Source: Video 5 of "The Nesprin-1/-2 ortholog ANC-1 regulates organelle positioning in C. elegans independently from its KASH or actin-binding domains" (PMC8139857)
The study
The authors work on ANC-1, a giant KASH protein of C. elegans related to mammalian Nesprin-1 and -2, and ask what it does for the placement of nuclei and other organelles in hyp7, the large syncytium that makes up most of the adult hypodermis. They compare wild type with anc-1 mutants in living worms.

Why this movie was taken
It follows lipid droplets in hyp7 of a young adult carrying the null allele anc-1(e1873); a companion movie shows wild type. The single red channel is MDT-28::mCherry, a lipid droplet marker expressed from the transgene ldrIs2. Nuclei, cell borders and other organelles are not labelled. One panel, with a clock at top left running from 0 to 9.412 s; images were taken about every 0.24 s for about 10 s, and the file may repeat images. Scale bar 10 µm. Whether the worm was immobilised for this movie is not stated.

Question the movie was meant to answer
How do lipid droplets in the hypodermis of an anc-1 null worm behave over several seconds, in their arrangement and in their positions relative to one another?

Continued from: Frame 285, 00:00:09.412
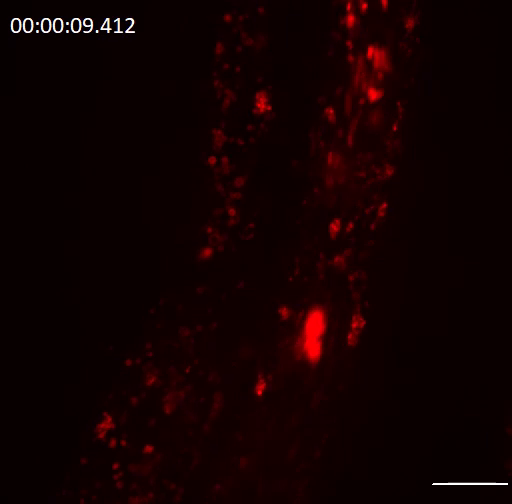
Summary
Hyp7 is one shared cytoplasm beneath the cuticle, strained whenever the worm bends. ANC-1 is known from earlier work to hold its nuclei in place. In this null animal, MDT-28-coated lipid droplets are carried along the body axis in bursts. For half a second the field only drifts back about 0.5 µm; then a first surge runs until about 1.7 s and a second peaks near 1.9 s, both reaching roughly 20 µm/s. The flow around the leading mass brakes by 2.9 s. A patchy 1–2 µm/s creep persists until at least 5.6 s, while farther along the body the stream still runs at about 4 µm/s or more until about 4 s. Droplets in the other band streak briefly at 5.8 s. A third surge builds from 7.2 s, peaks at 12–13 µm/s, slows by 8.7 s and is quickening again at 9.4 s.

The leading mass travels roughly 45 µm, while many neighbouring clumps shift only a few micrometres. A slight opposite body shift precedes the first surge and accompanies the third, so muscle contraction probably drives the flow, although muscle is unlabelled.

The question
Droplets in this worm do not keep a fixed arrangement. Isolated droplets, rings and clumps slip past one another, and neighbours a few micrometres apart can be separated by about 10 µm within a second or so. Movement is uneven: some clumps hold together and stay almost in place. The clearest evidence is at 1.931–2.654 s and 7.481–9.412 s. Between 2.9 and 5.6 s, displaced droplets largely keep their new positions, with no clear recoil.

In the companion wild-type movie, about 90% of tracked droplets stay within 0.5 µm of their relative positions over 9.4 s, with no surge. That supports a role for ANC-1, but the wild-type worm also showed no measurable body shift, so its droplets may have been strained less.

The movie answers the descriptive question clearly for this animal. It answers only partly why this happens: one worm of each genotype is compared, and the bright masses could lie in deeper tissue, since MDT-28 is also found in muscle and intestine (PMC6797801). Ongoing push also prevented a full recoil test.

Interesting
1. Some clumps stay put beside fast streams, as at 2.413 and 8.688 s. They could mark ANC-1-independent anchors, such as attachments near muscle, or lie at another depth. The slip is certain, its cause is not. Fast volumetric imaging with labelled hyp7 membrane, muscle attachments and microtubules would separate these.

2. The main stream runs the same way in every surge, without visible return, while landmarks elsewhere retreat slightly, mostly late in the movie. Fluid may return out of view, or the body may simply be bending. I am fairly sure of the direction, unsure of the cause. Imaging a longer stretch of hyp7 with muscle calcium, then paralysing the muscles, would test it.

3. The leading mass stays together over tens of micrometres but changes shape, and its rear gains on its front at the end. It might be adhering droplets, or droplets trapped with another organelle. Confidence is low. Co-labelling ER, mitochondria, nuclei and intestine would identify it, and laser-disrupting its attachments could test cohesion.

